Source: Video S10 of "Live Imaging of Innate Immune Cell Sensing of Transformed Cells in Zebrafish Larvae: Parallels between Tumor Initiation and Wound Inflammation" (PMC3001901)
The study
The authors express oncogenic human HRAS (V12RAS) in cells of living zebrafish larval skin and film how the host's innate immune cells behave around these transformed cells, compared with their behaviour at wounds.

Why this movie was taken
It is part of the close-up description of single leukocytes near V12RAS cells. Green: V12RAS-eGFP fusion protein, located at the membrane of transformed cells (here a clump of two). Red: LysC:DsRed, here labelling a neutrophil. Some larvae in this figure also carry fli:eGFP, a green cytoplasmic label of early myeloid cells; whether this one does is not stated, and the other green patches are not identified. Single panel, a 3-D reconstruction of live confocal stacks, with X (green), Y (red) and Z (blue) orientation arrows at lower left. The printed clock (h:min:s) runs from 0 to about 1 h 3 min. Larval age and exact frame interval are not given for this movie; no scale bar.

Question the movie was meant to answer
How does the neutrophil behave in relation to the V12RAS cells over time, and does the shape or content of either cell type change?

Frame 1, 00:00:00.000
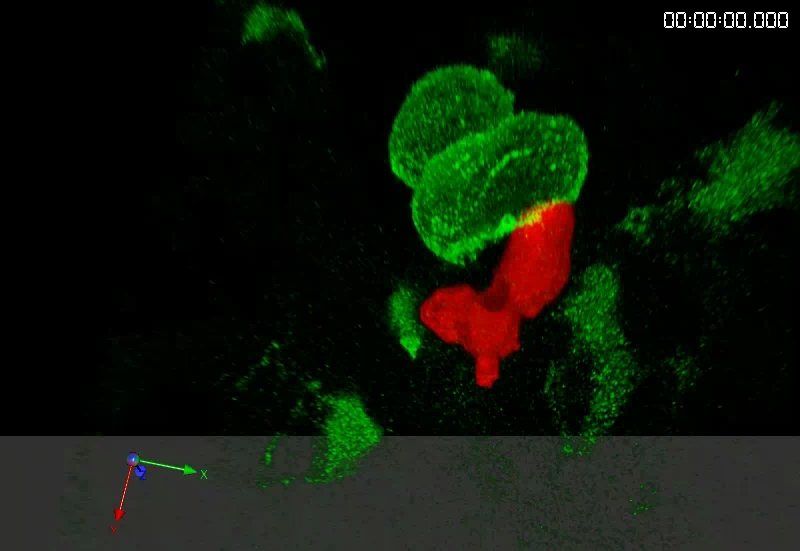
A neutrophil is already in contact with a pair of transformed skin cells as the recording opens. The two cells express V12RAS, a HRAS mutant locked in its GTP-bound state that keeps growth signalling on. The eGFP fusion sits at the membrane, so it outlines two rounded, closely apposed bodies; a brighter ridge on the nearer cell is probably a membrane fold.

Neutrophils patrol tissue by actin-driven crawling, steered by chemoattractants. At wounds, hydrogen peroxide and chemokines from damaged epithelium are known to draw them in, and they can engulf debris. The experiment asks whether living oncogenic cells, without a wound, provoke similar pursuit, contact or uptake.

The LysC:DsRed neutrophil is polarised and irregular, as expected of a motile cell: a broad lobe presses against the nearer V12RAS cell, while its body bends away into a side lobe and a short, blunt process. Signals from both cells overlap along the contact, which fits tight apposition, although limited axial resolution could also produce it. A dimmer spot at the bend may be nucleus, vacuole or merely a thin region. I see no clear V12RAS-eGFP inside the neutrophil, and both transformed cells look intact. One frame cannot tell whether it is arriving, holding on or leaving.

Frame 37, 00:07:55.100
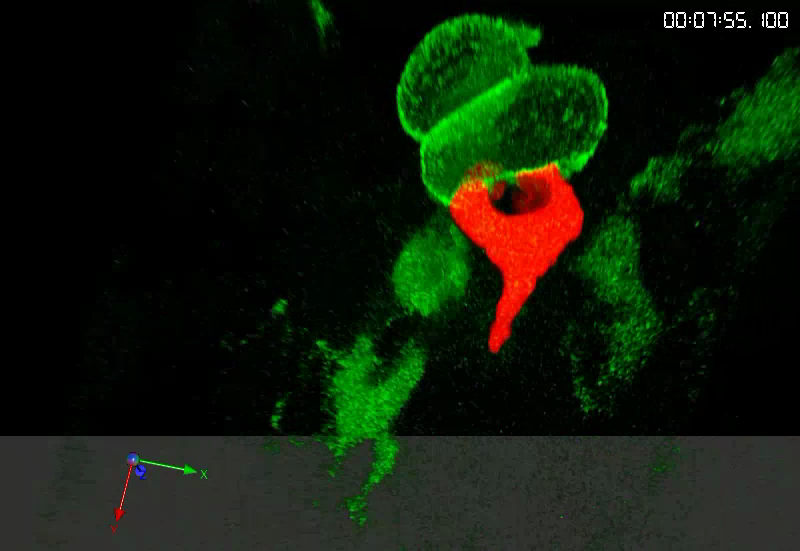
The neutrophil stays with the V12RAS pair and remodels its grip, and the transformed cell puts out membrane where that grip lets go. Within about four minutes the neutrophil draws in its side lobe and spreads from one corner along most of the nearer cell's face. It sends a projection over or beneath that cell, which emerges beyond the junction and dents the far cell's flank from about 5:43 to 6:23, so it touches both cells; the dim DsRed seen through the eGFP membrane fits a process lying behind it better than entry. By 6:36 the projection is withdrawing.

As the neutrophil slides off the nearer cell's outer corner at 6:10, a tapered V12RAS-eGFP spike appears there and thickens into a ragged tuft. Membrane stuck to the departing neutrophil could be drawn out, or RAS-driven protrusion or blebbing could push it out. At 7:28 the neutrophil hooks an arm around the tuft, and by 7:55 the tuft has largely flattened as two arms hold the cell around a gap. The hook resembles a phagocytic cup, but I see no clear V12RAS-eGFP left inside the neutrophil. Its dark spots shift and vanish within minutes, so they are probably folds or transient vacuoles.

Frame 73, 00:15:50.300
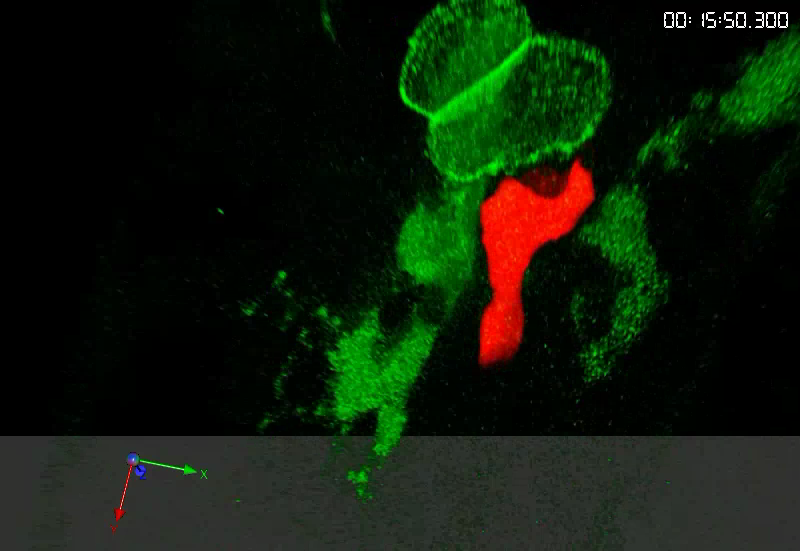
The neutrophil is letting go and re-engaging, probing rather than holding one fixed grip. By 9:14 it touches the nearer V12RAS cell only by a narrow tip, while a new side arm overlaps the rounded eGFP-positive neighbour and the former tail thickens. The contact thins to a hairline and is open by about 10:20, while the rear end is broad, as if becoming a second front. The neutrophil does not leave: it is back on the V12RAS cell at 11:13, shifts its contact along the surface, draws in the arm, and ends with two short prongs barely touching. Competing actin-rich fronts probably cause this switching, perhaps with a local cue from the transformed cell recapturing it.

The nearer V12RAS cell deforms too: its contact face becomes scalloped and, at 13:11, its side turns concave and angular. A small ragged tuft then stands at the outer corner from 13:25 to about 14:17, after the neutrophil has moved off that end of the face, before the outline largely rounds again. Pulling by the neutrophil, or the cell's own cortical contraction and ruffling, could do this. I see no clear V12RAS-eGFP uptake. A fainter eGFP strand now links the neighbour toward the pair, perhaps its own process.

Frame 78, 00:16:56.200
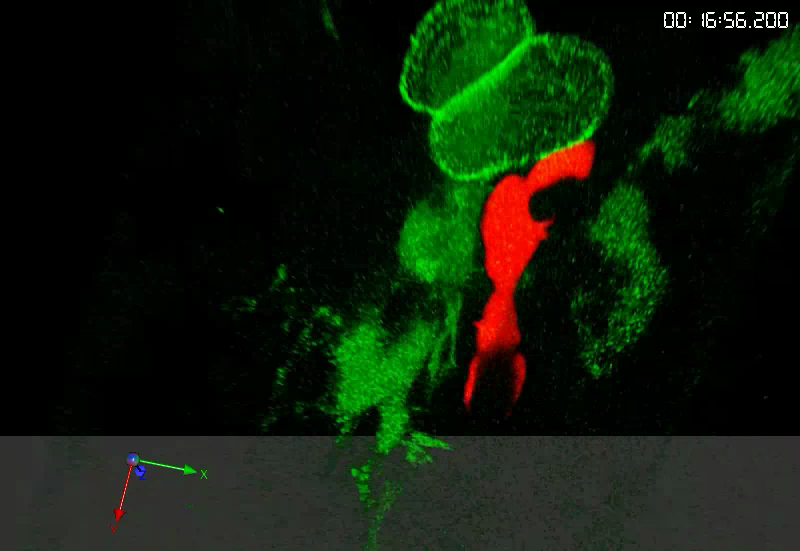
The neutrophil renews its hold on the V12RAS cell while extending its opposite end, so it is being stretched between two active ends. Within about 26 seconds, one prong becomes an arm reaching the outer corner of the transformed cell, and by 16:56 its tip lies flat along the membrane. The overlapping signal there fits tight apposition, with no visible V12RAS-eGFP uptake.

A dim spot near that corner at 16:03 opens into a notch between arm and body by 16:16, which favours a surface pocket over a nucleus. Meanwhile the far end lengthens and repeatedly forks around a faint hollow, supporting the earlier idea of a second front. Competing actin-driven protrusions with contraction at the waist probably explain this, although the hollow could be a cup, a thin sheet or a part leaving the imaged depth.

The V12RAS cell's scalloped face smooths as contact moves to the corner, so the deformation is reversible. The fine, comb-like eGFP processes among the unidentified neighbours appear in a single 13-second step at the end, too abruptly for several cells to have grown extensions together; movement of the larva during the scan is likelier.

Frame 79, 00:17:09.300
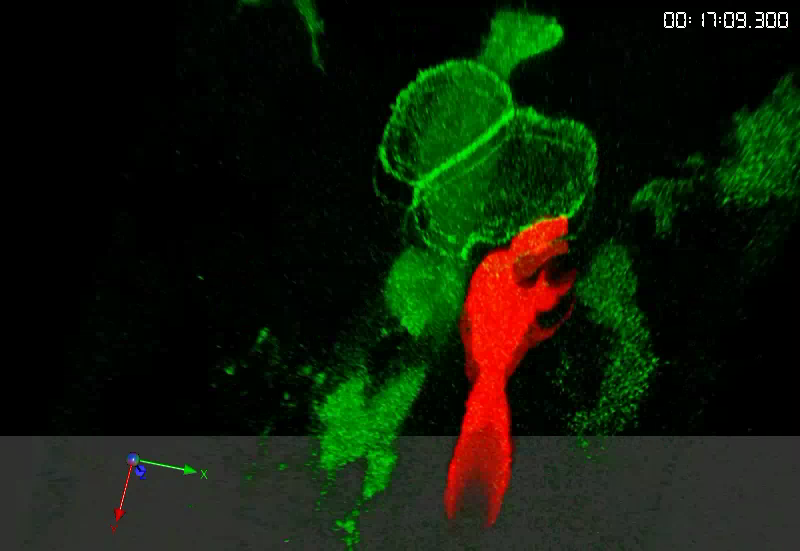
The neutrophil keeps its corner grip on the nearer V12RAS cell while its opposite end stays extended, so the two-ended stretch persists. The whole field jumps together within these 13 seconds, which is an abrupt movement of the larva, not crawling or slow drift. Relative to the V12RAS pair, the neutrophil's far end reaches somewhat farther, its waist looks thicker and the forked end's hollow is partly filled. Cytoplasm flowing into that end behind new actin protrusion could explain this, but the doubled outlines show that two positions are blended in one scan, so the extra finger-like prongs beside the notch may not all be real.

The V12RAS cell's contact face is indented again over the neutrophil's shoulder, supporting reversible local deformation. I see no clear V12RAS-eGFP uptake.

The fine eGFP processes near the neighbours largely disappear as the tissue jumps, which supports movement during the scan as their cause. The eGFP patch beyond the far V12RAS cell probably just entered view.

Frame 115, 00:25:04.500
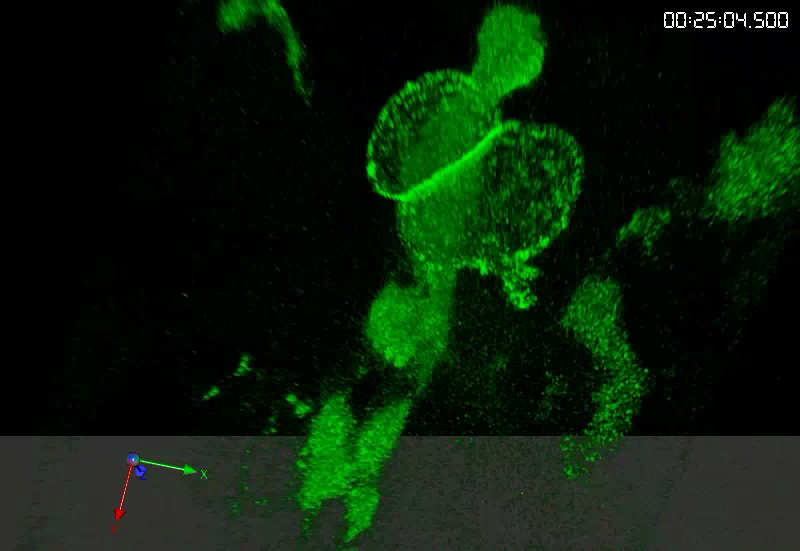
The neutrophil releases the V12RAS pair and crawls away, and the transformed cell's surface, already ruffling beneath it, then puts out a bleb. By 18:28 the corner grip is reduced to slender prongs, and a ring-like side extension briefly meets the rounded neighbour. The V12RAS face is scalloped and ragged while a thin strand still reaches toward it at 19:47 and until the last touch at about 20:54. By 21:07 contact is broken; the former contact end trails as a tapered tail, then rounds up as the cell leaves view by 23:45. The far end has probably won the actin competition, with rear contraction detaching the old grip. I see no V12RAS-eGFP leaving with it.

From 23:45 a rounded lobe swells at the vacated face, and by 24:25 it is a hollow membrane-bounded sphere on a narrow base, turning ragged by 25:04. That shape fits a pressure-driven bleb better than a tether, perhaps where contact loosened membrane from cortex; RAS-driven ruffling may contribute. Because it grows minutes after separation, direct pulling cannot explain its extension. A similar tuft stood at 6:10 to 7:41 beside the attached neutrophil, so protrusion does not need the whole leukocyte to leave. Both bodies remain intact, though the outlines look more beaded.

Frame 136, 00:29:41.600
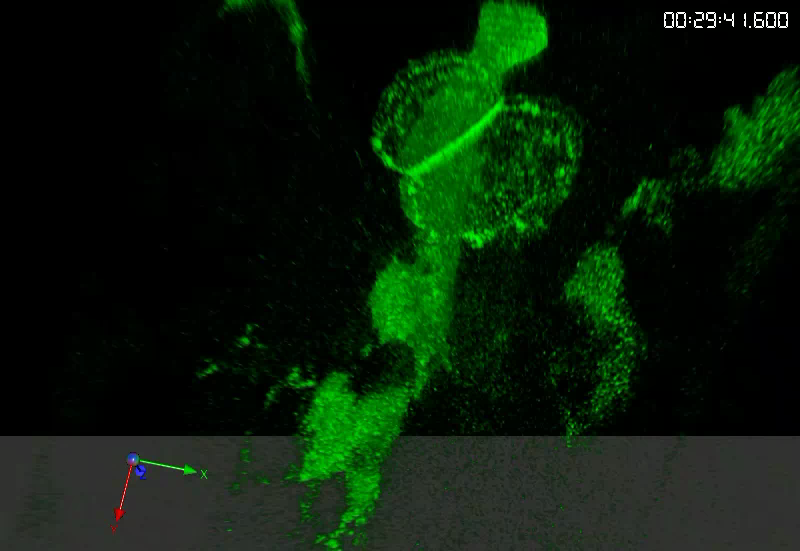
The transformed cell takes back its outgrowth while no neutrophil is in view, so its surface recovers without the leukocyte. At 25:57 the ragged projection has narrowed to a stalk with a faint thread at its tip, and by 26:36 it has mostly collapsed into a lumpy base. The base then flattens more slowly, and by 29:41 the cell is smoothly rounded there apart from small bright membrane clumps.

Actomyosin contraction probably pulls the projection in, folding surplus V12RAS-eGFP membrane into those clumps. Blebs elsewhere also retract within a minute or two, but the tapering stalk and thread fit a withdrawing protrusion at least as well. I see no fragment shed, and full recovery argues against lasting membrane damage from the contact.

The junction between the two V12RAS cells stays sharp and both remain intact. Their free surfaces look more speckled and less continuous, perhaps through membrane clustering or small folds, though bleaching or a depth shift could contribute.

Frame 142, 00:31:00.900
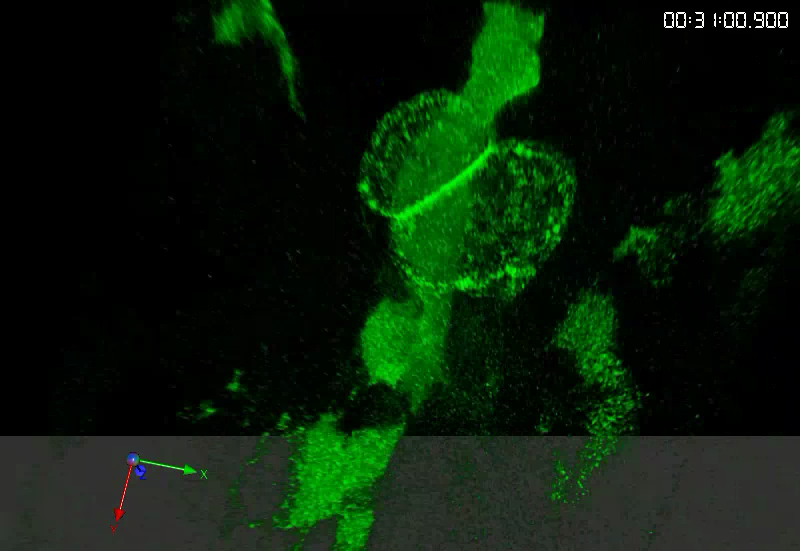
The transformed pair is at rest, with no neutrophil in view and little lasting change over these 79 seconds. The nearer V12RAS cell stays rounded, with only a small, faint bulge on the face it shared with the neutrophil. That could be residual ruffling, but nothing regrows like the earlier outgrowth. The junction remains sharp, and I see no fragment shed. The tissue jumps abruptly at 29:54 and again by 31:00, partly springing back after the first jump; these are probably twitches of the larva, not drift or migration.

The nearer cell's rim looks thin and almost continuous at 29:54, beside ghost outlines, then speckled again 13 seconds later. Tissue movement during the scan made that difference, so it says nothing about membrane clustering.

At 30:47 the eGFP neighbour and strand merge into one broad column overlapping the pair, then narrow again by 31:00 as the field jumps. That is too abrupt for growth and probably shows the larva starting to move mid-scan. The strand I called the neighbour's process may instead belong to a longer structure above or below the pair, whose signal could account for the diffuse band across both V12RAS cells.

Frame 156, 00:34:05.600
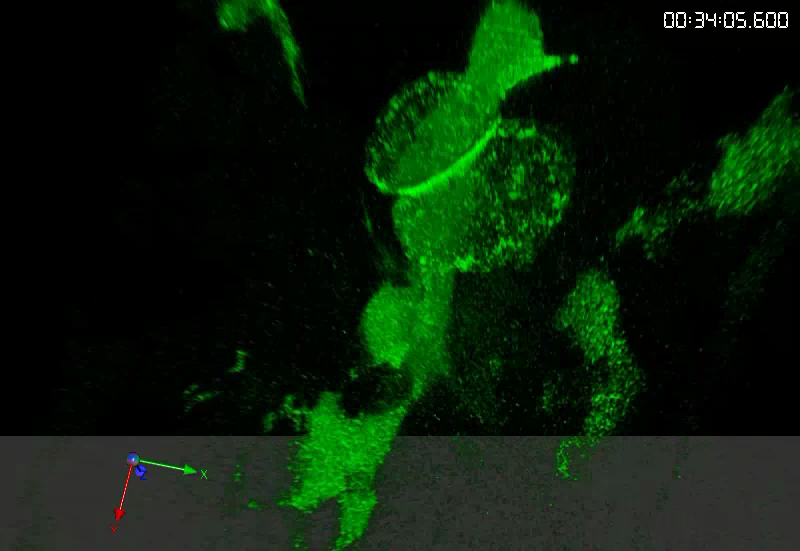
The eGFP-positive structure beyond the far V12RAS cell is now actively protruding, while the transformed pair stays intact with no neutrophil in view. From about 32:33 a nub on its side lengthens steadily into a tapered spike, with a small bead at its tip by 34:05. Growth from one fixed base over some 90 seconds, with the tissue still, fits actin-driven extension and not the single-frame distortions seen when the larva moves. The spike points sideways, away from the pair, so nothing shows that it is a response to V12RAS.

This structure appears continuous with the diffuse band across both transformed cells and the strand beyond them, supporting one long body above or below the pair. It could be a myeloid cell or, since fli reporters elsewhere also mark endothelium, a vessel.

The V12RAS junction stays nearly straight until about 33:39, then bows into the nearer cell by 34:05. Unequal cortical tension or pressure could cause this, but the nearer rim also dims, so a depth shift may contribute.

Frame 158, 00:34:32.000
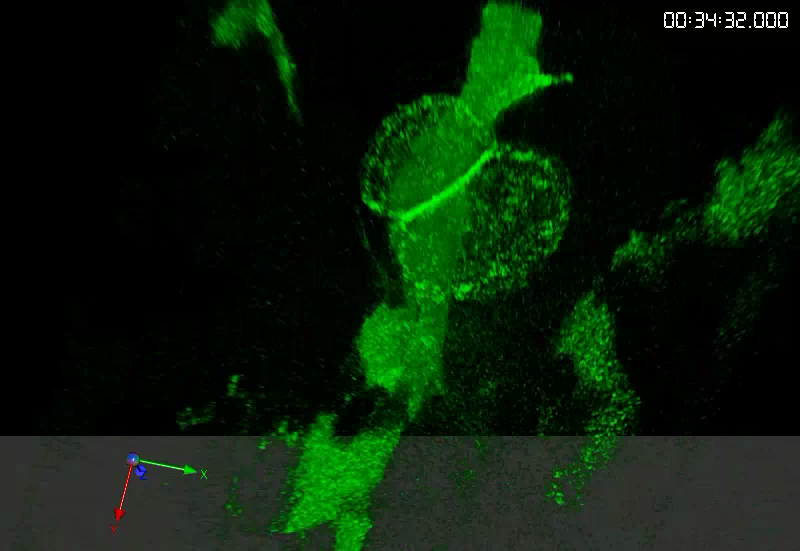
The transformed pair comes through a brief whole-tissue movement unchanged, still with no neutrophil in view. At 34:18 both V12RAS cells show doubled outlines and nearby eGFP signals are sheared into streaks. By 34:32 the pair, its neighbours and the long structure have all shifted together, keeping nearly the same arrangement. A shared jump like this is not cell migration; it is probably a twitch of the larva or a re-centring of the specimen during the scan.

The junction between the two V12RAS cells, bowed at 34:05, is nearly straight again 26 seconds later. Because it recovers across this movement, I now favour motion or depth distortion over the unequal cortical tension I suggested, although a brief real flexing is still possible. Both cells stay rounded and attached, with no fragment shed.

The spike on the long eGFP-positive structure survives at about the same length, which supports its being a real process and suggests its growth has paused.

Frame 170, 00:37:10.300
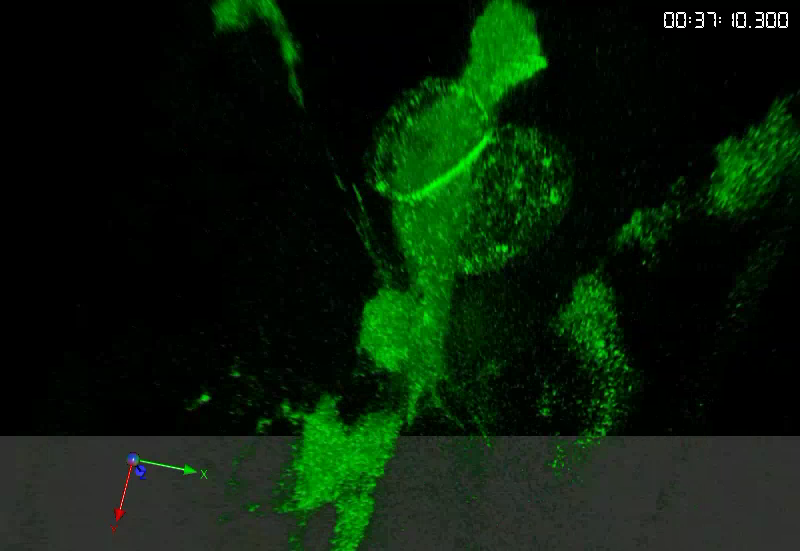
The long eGFP-positive structure withdraws the spike it had just grown, while the transformed pair remains intact with no neutrophil in view. The spike keeps its length until about 35:24, then shortens steadily to a blunt corner by 37:10. Extension, pause and retraction from one base fit an exploratory actin protrusion that failed to stabilise, in either a myeloid or an endothelial cell.

Fine strands beside the pair lengthen and by 37:10 nearly reach the slender eGFP strip lying off the far cell's flank, while thin branches appear at the structure's opposite end. These could be new filopodia, although a gradual depth change could also reveal existing processes.

The nearer V12RAS cell briefly folds its free edge inward at 35:24 and smooths within half a minute, so its cortex still remodels without contact. Its junction bows toward it again within about half a minute of the tissue movement, then holds a steady curve until it eases toward 37:10. A curve held for nearly two minutes in still tissue revives the unequal tension or pressure I had set aside, though the dimming rim still allows a depth contribution.

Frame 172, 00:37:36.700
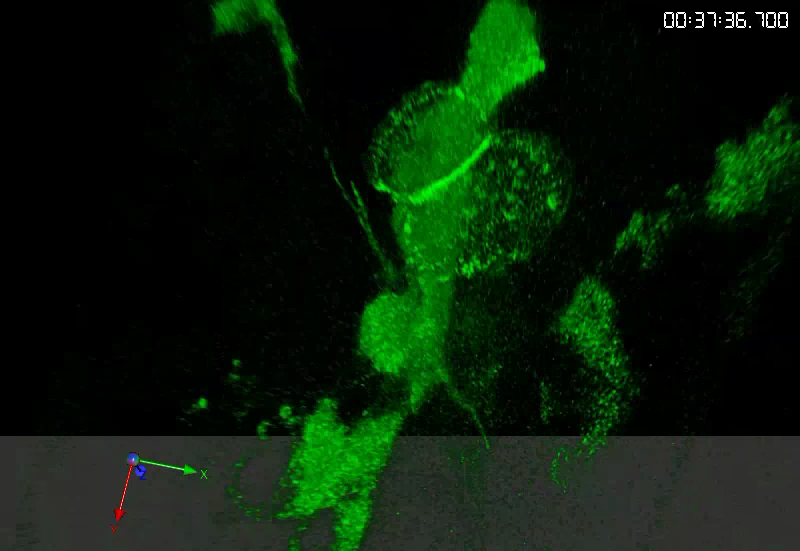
The transformed pair rides through another brief tissue movement and comes back unchanged, with no neutrophil in view. At 37:23 both V12RAS cells are displaced toward the neighbours with doubled outlines, while more distant cells shift less. Thirteen seconds later everything is almost back in its original place. A displacement that reverses this fast fits a larval twitch caught partway through the scan, and makes re-centring less likely for this episode.

The junction looks straighter in the distorted frame but is bowed into the nearer cell again at 37:36. Because the curve outlasts the twitch, it is probably a real shape held by unequal tension or pressure, although one view cannot exclude a depth effect. Both cells remain attached, with no fragment shed.

The fine strands beside the pair and one slender branch at the long structure's end look sharper and more continuous than before, at similar reach. This supports their being real processes, but their clearer outline probably reflects depth or stillness more than new growth. The withdrawn spike does not regrow.

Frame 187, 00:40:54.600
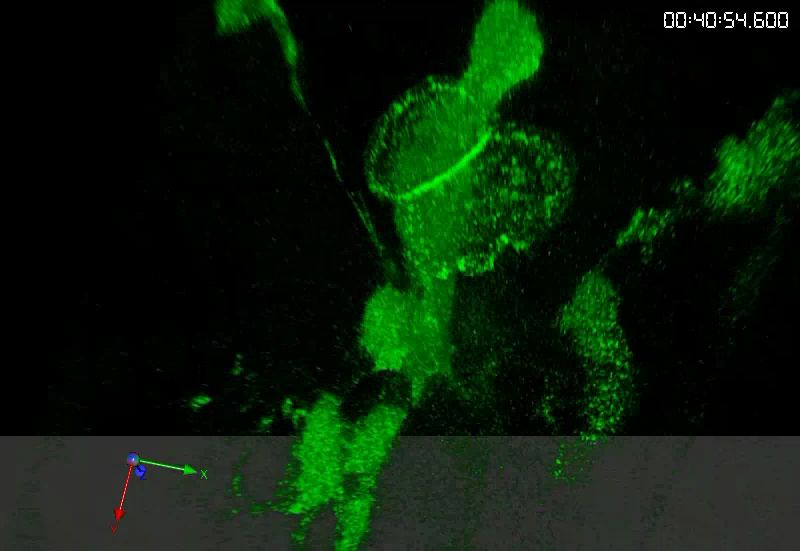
The two V12RAS cells briefly part along their junction and then re-seal, so their attachment is dynamic. From 38:16 the single bright line becomes two dimmer ones, clearly separated at 38:42. They close again from one end by 39:09, and the junction is single and bright by 39:48. This suggests it is bright because two V12RAS-eGFP membranes lie together. The surrounding tissue holds still throughout and the outer rims are not doubled, so movement during the scan does not explain the split. Loosened adhesion under cortical tension could open it, although part of the contact leaving the imaged depth could look similar.

The nearer cell then folds the face the neutrophil once held, from a ragged edge at 39:48 to a notch and curled lobes by 40:54. No neutrophil is in view, so this remodelling again needs no visible contact; intrinsic cortical contraction or ruffling is likely.

The slender branch on the long eGFP structure fades between 39:09 and 40:28, while a dark cleft widens through the broad eGFP cell beyond the rounded neighbour and a void opens nearby. Retraction and cell division into lobes are possible, but an unlabelled body moving in or a depth change would look similar.

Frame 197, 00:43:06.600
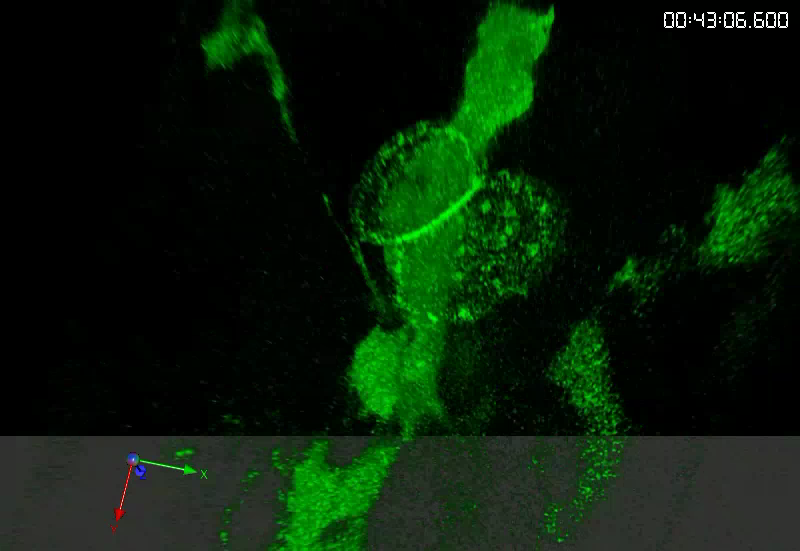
The nearer V12RAS cell unfolds the face the neutrophil once held, with no neutrophil in view. The curled lobes and notch, thick with V12RAS-eGFP, survive a larval twitch at 41:08 and are still ragged just before a second at 42:00. In the next scan they are largely gone, leaving a rounded edge with only a shallow notch at 43:06. Relaxed cortical contraction or retracting ruffles could return the folded membrane to the surface, but because the loss coincides with the second twitch, a change in tilt or depth may contribute. The nearer cell's body stays speckled throughout; one view cannot separate its upper and lower membrane from internal vesicles.

The junction stays single, bright and bowed, so the re-sealed attachment holds through the twitches, and I see no fragment shed.

The cleft through the broad eGFP cell beyond the rounded neighbour mostly fills by 42:27, leaving one body with a small hole lower down. That weakens the division into lobes I raised; a passing unlabelled body, reversible reshaping or a depth shift remains possible.

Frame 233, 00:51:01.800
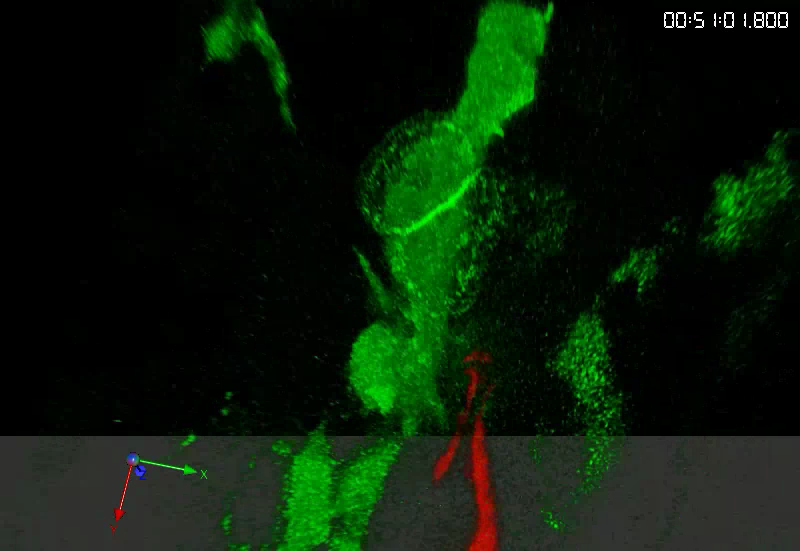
A neutrophil returns toward the transformed pair, led by a thin process. Its DsRed first appears at the edge of view at 48:23. By 49:42 it has a pointed front aimed toward the nearer V12RAS cell. That tip slips back slightly over the next 40 seconds while a second arm extends beside it; then, between 50:49 and 51:01, a faint, blunt tip leaps ahead where the two arms converge. No contact is visible. Stall, retraction and renewed protrusion fit exploratory actin fronts, perhaps in a narrow tissue space, although a depth change could reveal part of the faint tip. A cue from the V12RAS cells may guide it, but patrolling could also bring it back; whether it is the earlier neutrophil is unknown.

The nearer V12RAS cell fades by 45:45, recovers and fades again by 51:01, so depth or tilt is likelier than damage. Its junction bow varies too, weakening the case for sustained tension.

The fine strand beside the pair shortens to a stub by 44:25. The cleft in the broad eGFP cell reopens and persists, so separate lobes or cells remain possible.

